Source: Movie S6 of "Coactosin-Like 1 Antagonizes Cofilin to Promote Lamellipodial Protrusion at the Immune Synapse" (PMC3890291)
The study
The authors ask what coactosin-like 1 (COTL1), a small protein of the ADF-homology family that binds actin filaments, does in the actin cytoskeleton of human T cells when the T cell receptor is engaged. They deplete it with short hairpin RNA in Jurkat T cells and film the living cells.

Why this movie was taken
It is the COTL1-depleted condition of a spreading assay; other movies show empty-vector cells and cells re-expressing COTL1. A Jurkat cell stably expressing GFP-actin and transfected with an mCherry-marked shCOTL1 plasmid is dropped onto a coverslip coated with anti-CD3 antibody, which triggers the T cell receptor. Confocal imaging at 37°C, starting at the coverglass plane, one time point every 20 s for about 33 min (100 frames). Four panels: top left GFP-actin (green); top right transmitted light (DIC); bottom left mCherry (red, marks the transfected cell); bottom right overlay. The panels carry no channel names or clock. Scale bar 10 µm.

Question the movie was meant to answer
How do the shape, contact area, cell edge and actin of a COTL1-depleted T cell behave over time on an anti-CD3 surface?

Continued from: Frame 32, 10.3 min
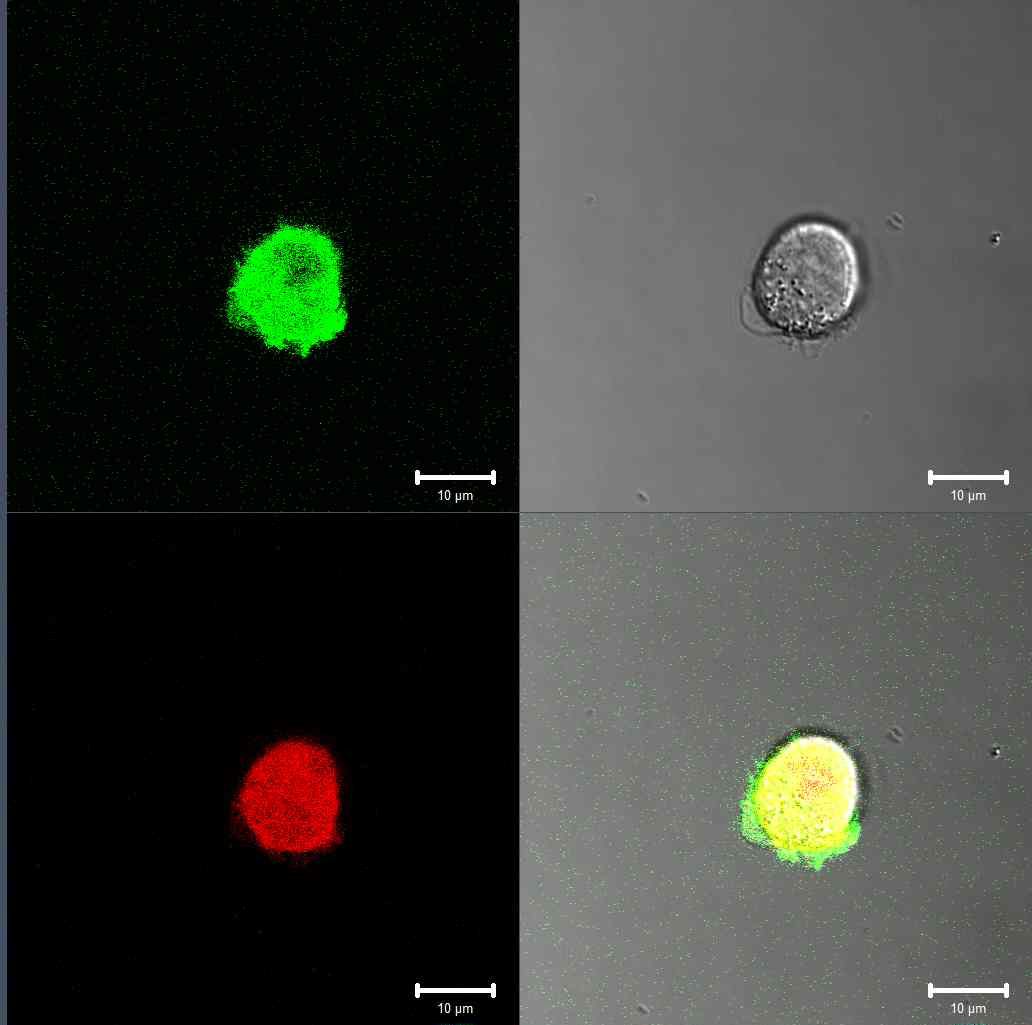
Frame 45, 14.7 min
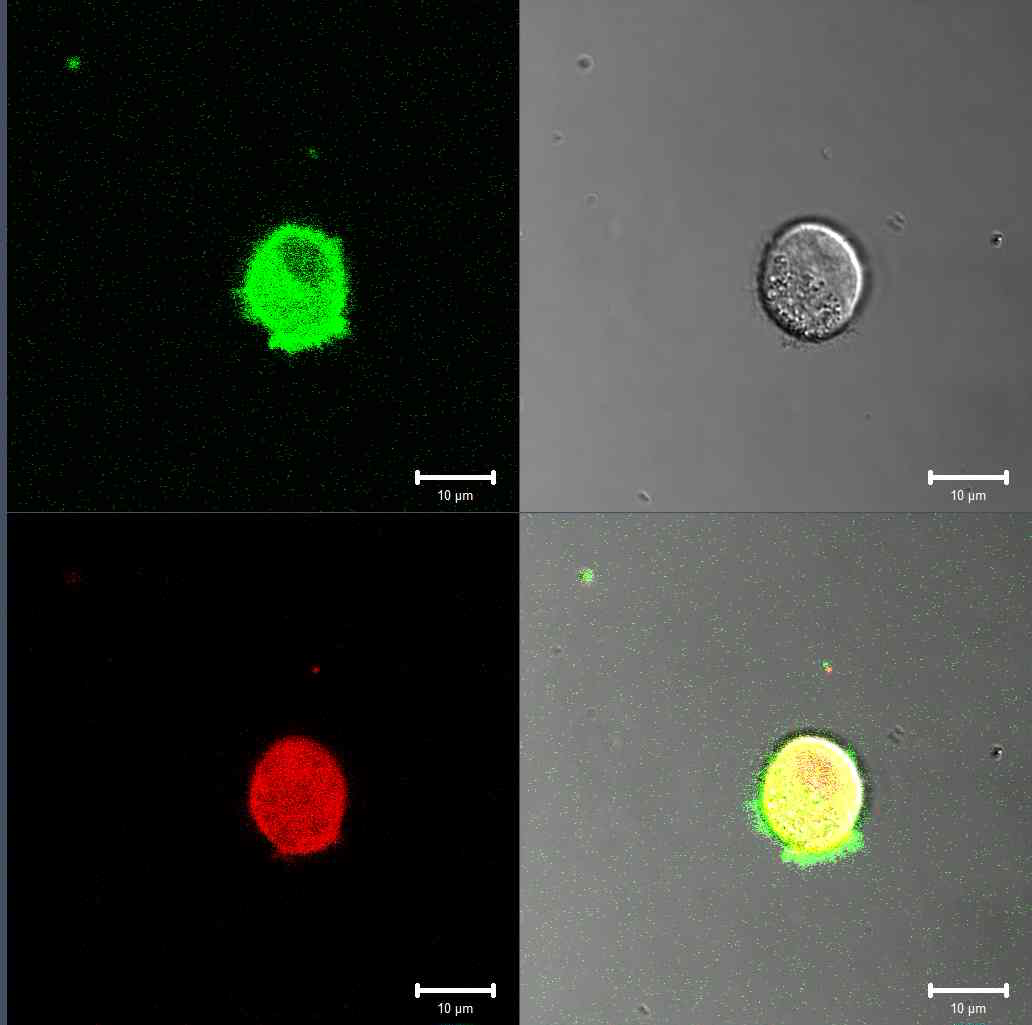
The cell keeps cycling through local protrusion and collapse, with no net spreading. A small loop at the organelle-rich end at 11.0 min gives way to short lobes. From 12.0 min a rounded protrusion grows there, and by 12.3–12.7 min it stands out about 6 µm, with a bright GFP-actin rim and a dimmer interior; the actin footprint peaks near 200 µm². It has shrunk to a stub by 13.3 min and merged into a ragged skirt by 14.0 min. Its mCherry is confined to a faint outline, and the interior holds only about 5% of the body's level, although fresh blebs were as bright as the body or brighter. So it is probably a thin sheet or ruffle with a thickened, curled edge rather than a bleb full of cytoplasm, and the curved membrane lines in transmitted light fit that. Filament disassembly, retraction by myosin or failure to adhere could each fold it back.

A GFP-actin tuft at the opposite pole at 14.0 min is gone by 14.7 min. The near-glass actin is then about 14 × 16 µm, no larger than at 10.3 min, while the mCherry area has stayed near 150 µm² and the body remains rounded. Actin assembly continues, so stabilising or anchoring the edge still looks limiting, consistent with COTL1 loss but not proof. The dim zone stays at the organelle-poor end and retains mCherry, again favouring nucleus.

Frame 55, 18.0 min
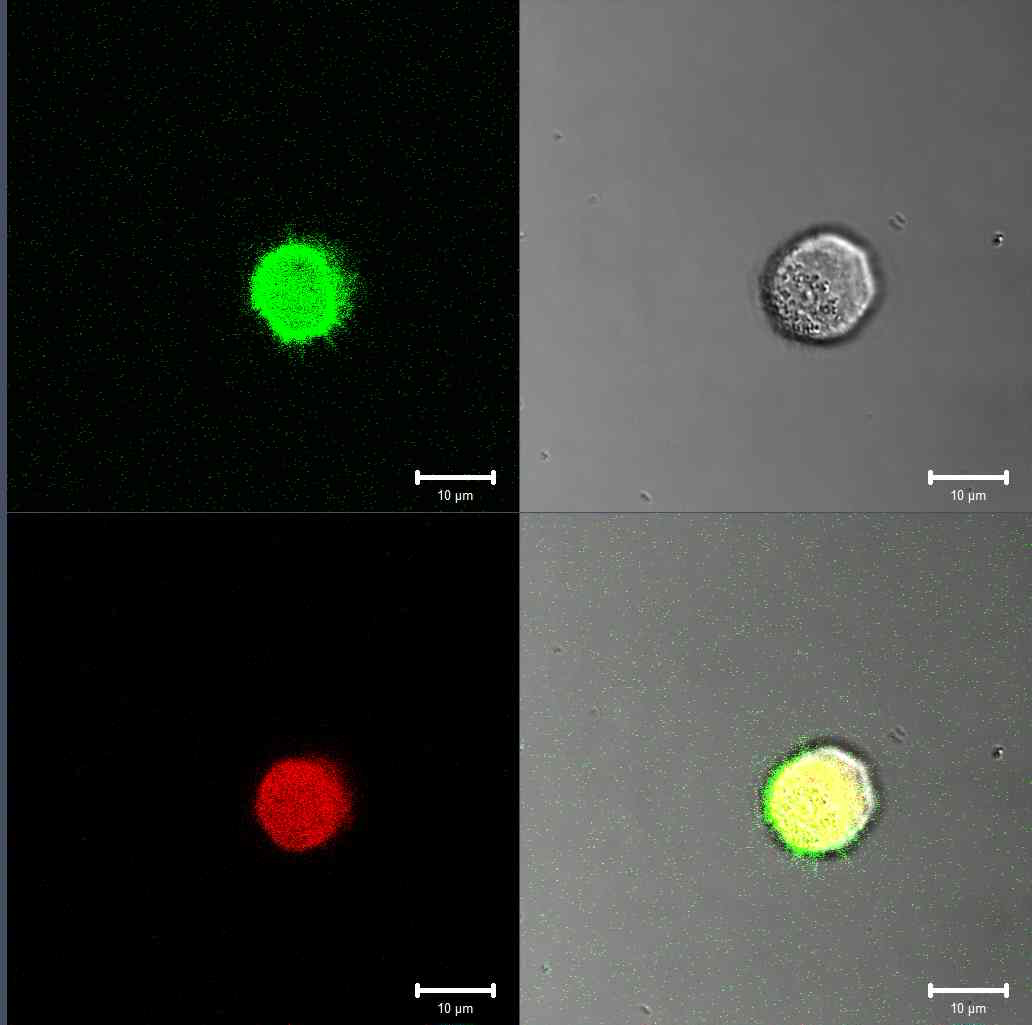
The cell pulls in its last polarised protrusions and rounds up, again without spreading. At the organelle-rich end the skirt resolves by 15.3 min into two pointed corners, which persist until about 16.3 min, longer than most earlier lobes. They have collapsed by 17.0 min, and by 18.0 min only short, faint GFP-actin spikes remain, probably filopodia or microvilli. Failed adhesion followed by myosin-driven retraction, or filament disassembly, could explain this.

The near-glass GFP-actin patch is now nearly round, about 12–13 µm wide, under a body about 15 µm across that overhangs it on the side away from most organelles. So the contact is narrower than the cell, the reverse of a spread T cell. Part of the apparent shrinkage may be a lower focal plane: the patch also narrowed at 15.3 min and recovered at 16.3 min.

The dim zone has almost vanished in this smaller section, as expected if it is nucleus lying above the contact, not actin clearing. The angular outline on the overhanging side might reflect uneven cortical tension.

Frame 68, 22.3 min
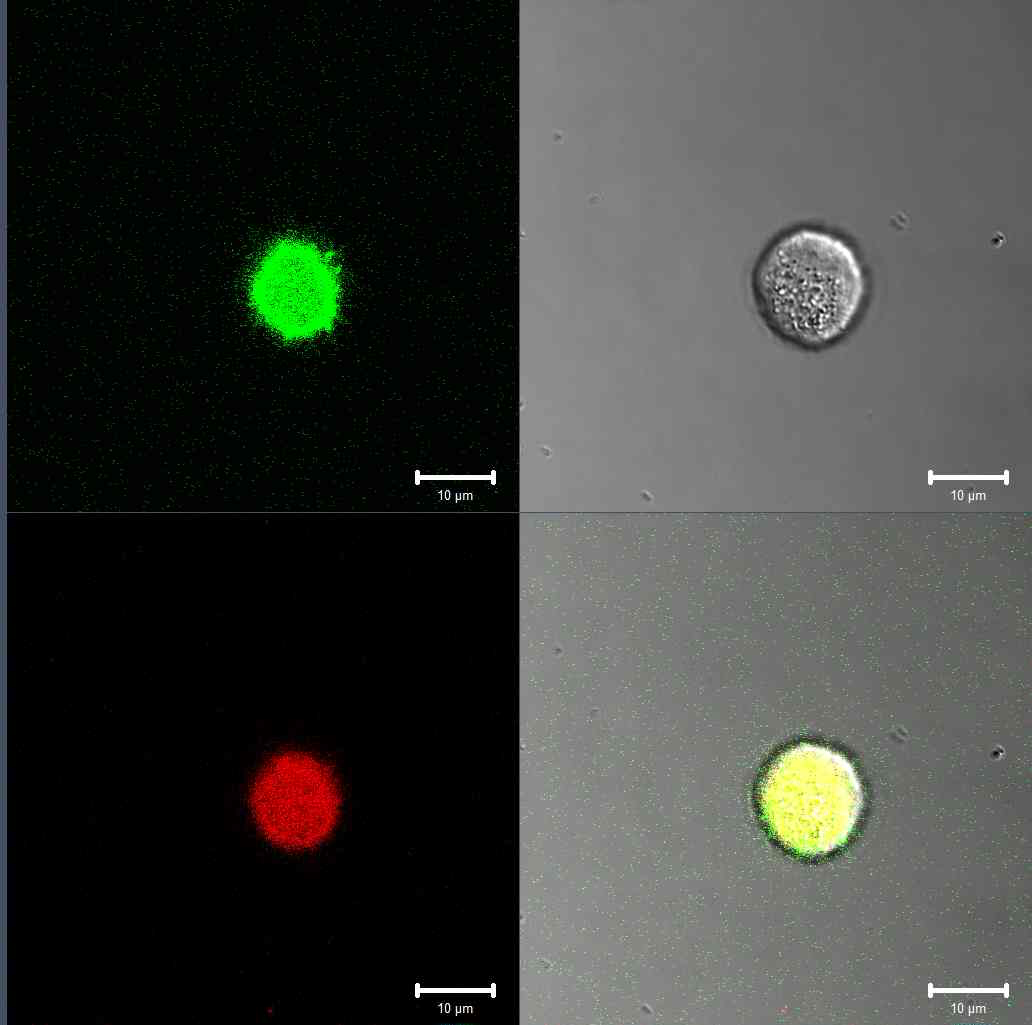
The cell settles into a quieter, rounded state, and its large protrusions give way to only short surface spikes. The near-glass GFP-actin patch still loses a little ground over these four minutes, from about 130 to 117 µm², or 13 to 12 µm across, and mCherry follows it more weakly. Brief, roughly 1 µm actin-rich knobs and spikes come and go at its edge, probably microvilli or filopodia, so actin is still remodelling locally but does not build a lamella.

The body loses its sharpest angles within 20 s, and its overhang becomes more even all round. The body itself barely moves; mostly the actin patch draws in from the organelle-rich side. The organelles also spread toward the cell's middle, perhaps because the cell rolled or its contents rearranged.

mCherry still matches GFP-actin closely, with no distinct peripheral ring or lasting central clearing. After more than 20 min on anti-CD3 the contact has never spread. Weakened receptor signalling, poor adhesion or COTL1 loss from the edge could each explain that. The rounding itself is not distinctive: an empty-vector cell, after spreading fully, has also shrunk to about 14 µm across by this age, though it keeps an actin ring and long filopodia.

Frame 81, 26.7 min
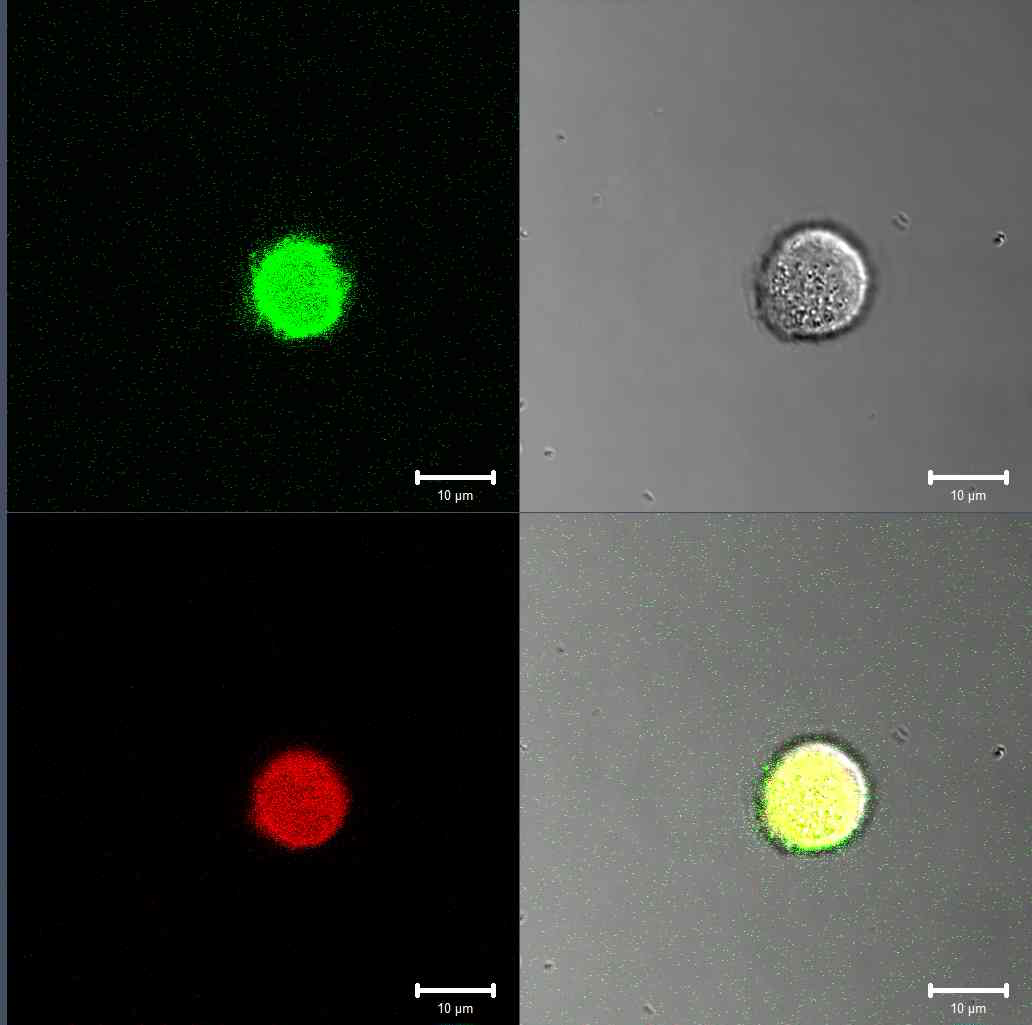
The cell stays rounded and still does not spread, although its edge becomes slightly more active again. The near-glass GFP-actin patch goes from a slightly oval 11 × 13 µm to a rounder 12–13 µm. mCherry widens with it, so the cell body has probably settled or shifted a little in the optical section rather than laid down a thin, actin-rich lamella.

Short GFP-actin spikes and corners still come and go, including a small point at 25.3 min that is mostly gone by 26.0 min. By 26.0–26.7 min transmitted light shows a scalloped, faint membrane about 1–2 µm wide on the organelle-rich side, with sparse GFP-actin beyond mCherry there. It is probably a small ruffle or cluster of microvilli, though tiny blebs are possible. The quiet state I described at 22.3 min was therefore not a complete shutdown: the cortex can still remodel, but these protrusions do not become a lasting contact. This late state says little about COTL1, because an empty-vector cell has by now also withdrawn to a patch about 12 µm across. Fading receptor signalling or loosening adhesion could produce it in either cell; what differs is that the control spread first.

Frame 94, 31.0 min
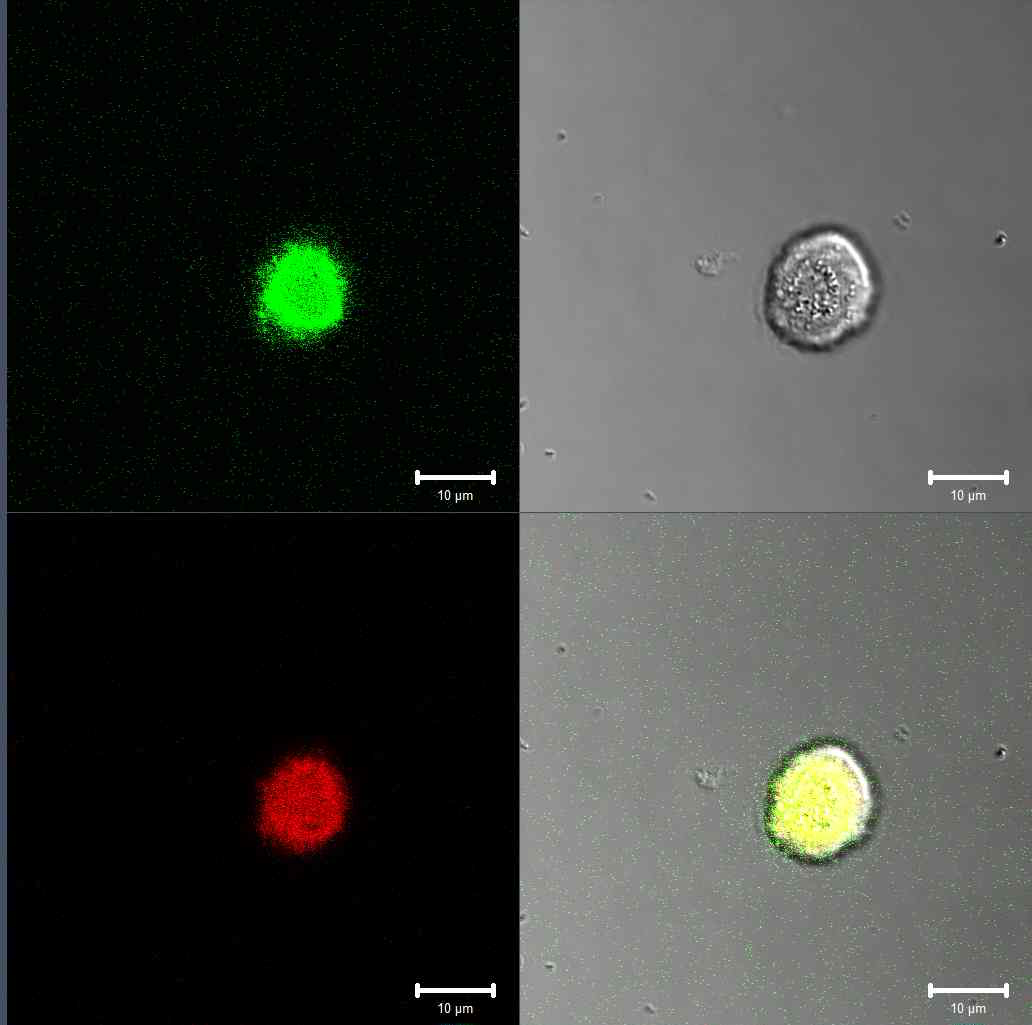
The cell still fails to spread, and its contact narrows under a body that keeps its size. The near-glass GFP-actin patch shrinks from about 12–13 µm to 11 × 12 µm, and mCherry shrinks with it. In transmitted light the body becomes slightly more oval, about 14–15 × 16 µm, and now overhangs the patch by roughly 1.5–2 µm on most sides, the increase being greatest at the formerly organelle-rich side where the ruffle stood at 26.7 min. A simple lean would not do that; the contact edge is more likely peeling inward as adhesion weakens or the cortex rounds up. A small focal drift could add to the shrinkage, since both markers have softer edges.

The cortex keeps remodelling: spikes of about 1 µm stand out on one flank at 28.7 min and on the opposite one at 30.3 min, then vanish. They are probably microvilli or filopodia that find no lasting hold, and the scalloped membrane seen at 26.7 min has not grown into a lamella. GFP-actin looks slightly sparser in the middle, but without a distinct ring this is not convincing central clearing.

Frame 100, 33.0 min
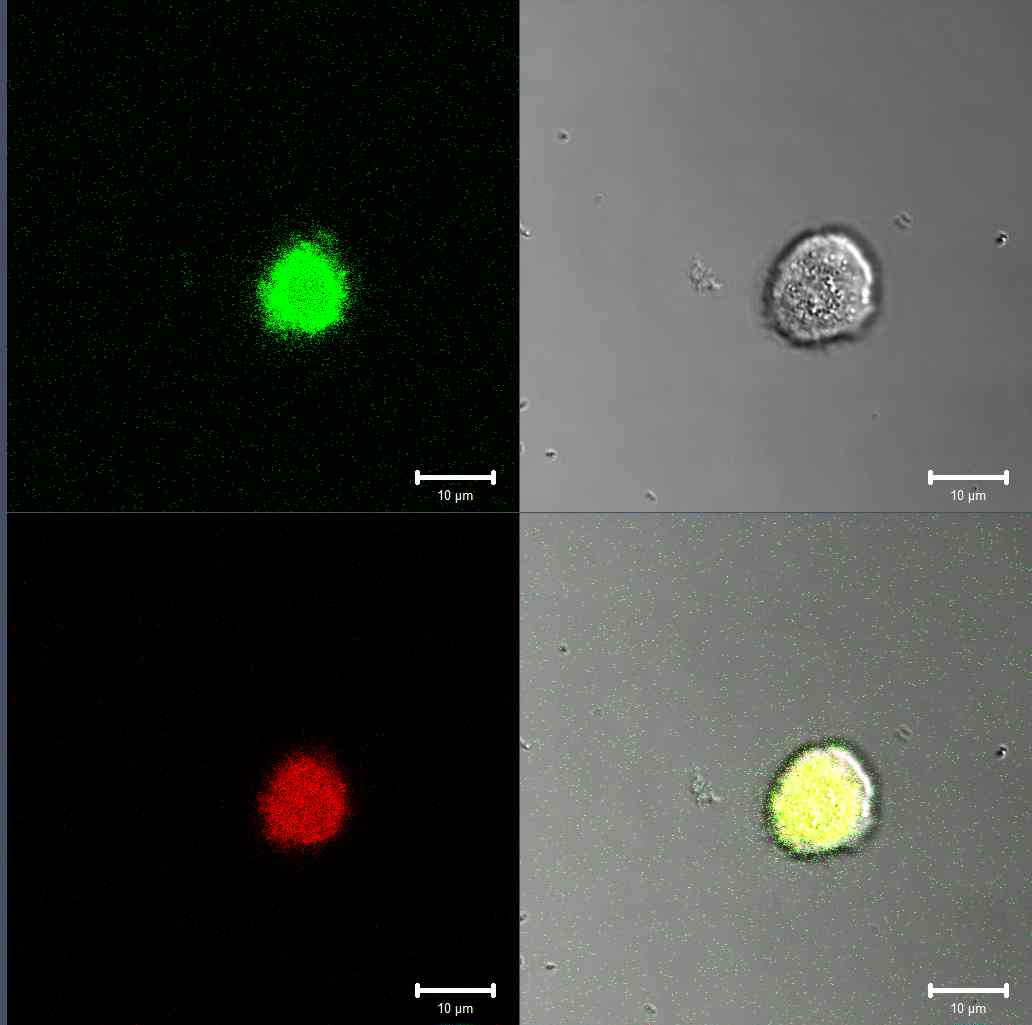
The cell ends the movie still unspread, repeating its cycle of small protrusion and withdrawal. From 31.3 to 32.0 min it pushes out a corner of about 1–2 µm, with a few short GFP-actin spikes. mCherry and the body outline extend there too, so this is a cytoplasm-containing bulge with a spiky actin edge rather than a thin lamella. The corner has largely withdrawn by 32.7 min, and a faint actin tuft appears at another edge at 33.0 min, perhaps a microvillus or small ruffle. The contact remains about 11 × 12 µm under a slightly rounder, 15 µm body.

Over 33 min, the cell has gone from large blebs through short-lived actin-rich protrusions to a rounded state. Actin can still assemble, but the cell never builds a lasting lamellipodium or distinct actin ring. The empty-vector cell built both within about 3 min, reaching roughly 26 µm across, and cells re-expressing COTL1 also spread, whereas a cell re-expressing the actin-binding mutant stayed blebbed and spiky and did not spread. That fits COTL1 helping to stabilise the protruding edge by binding filaments, perhaps by shielding them from cofilin. Poor adhesion or weak receptor signalling remains possible downstream of the loss, and one or two cells per condition cannot measure the effect.

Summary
Anti-CD3 clusters the T cell receptor; in T cells generally, this drives Rac–WAVE–Arp2/3 actin assembly, which pushes out a lamellipodium and flattens the cell. COTL1 binds the filaments and is thought to compete with cofilin for them (PMC8256272). This shCOTL1-expressing cell never completes that program. It starts nearly spherical (0.0 min), then throws out large blebs filled with both GFP-actin and mCherry (0.3–1.3 min), probably driven by myosin pressure against a weak cortex; the nucleus probably bulges into the largest. It reabsorbs them and blebs again until about 5 min. From 6.7 min GFP-actin-rich, mCherry-poor fringes, sheets and rimmed loops appear, so actin can still assemble and protrude, mainly at the organelle-rich end (10.3 min). These protrusions collapse and re-form, often within a minute or two, until the last corners withdraw by 17 min. The cell then stays rounded (22.3 min), making only small spikes, brief ruffles and a short-lived corner through 33.0 min, while its contact slowly narrows.

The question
The movie answers the descriptive question clearly. The cell changes from a blebbing, two-lobed shape (1.3 min) to a rounded one. Its near-glass actin patch grows from about 70 µm² (0.0 min) to brief peaks near 200 µm² (10.0 and 12.3 min), then falls to about 120 µm² (22.3 min) and 100 µm² (33.0 min). Much of each peak is thin fringe; the mCherry-filled area stays near 150 µm². The edge protrudes locally but does not hold, and no lasting actin ring forms. The empty-vector cell reached more than 500 µm², about 26 µm across, with a ring by 2–3 min; cells re-expressing COTL1 also spread, but one re-expressing the actin-binding mutant stayed below 200 µm². The failure to spread therefore fits loss of filament binding by COTL1, and suggests that edge maintenance fails rather than actin assembly altogether. The late rounding is not part of that defect, because the vector cell also withdrew, from about 10 min, to 12 µm by 26 min. Areas are approximate, because the patch is an optical section with a saturated display, and there are only one or two cells per condition.

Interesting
1. The cell blebs first and forms actin-rich protrusions only later. Its cortex or membrane–cortex links may be weak until receptor signalling builds up. The actin-binding-mutant cell also carried a large bleb until about 7 min, hinting that filament binding by COTL1 supports the cortex. The sequence is clear; the cause is a guess, since settling can itself cause blebbing. Compare bleb frequency over many control, depleted and rescued cells, with and without blebbistatin, using a membrane and an ERM marker.

2. Protrusions favour the organelle-rich end from about 9 to 16 min. The centrosome and its vesicles may polarise actin assembly there, or the bulky nucleus may simply occupy the other end. I am moderately sure of the bias and unsure of the cause. Label centrosome and nucleus, then map protrusions over many cells.

3. The body slips early, leans a little near 18 min, and later overhangs its shrinking near-glass patch on most sides (about 31 min). Weak anchorage may cause edge collapse rather than follow from it. Confidence is low to moderate, because focus may drift and the control also loses contact late. Test with interference reflection microscopy, phospho-ZAP-70 imaging and added integrin ligand.

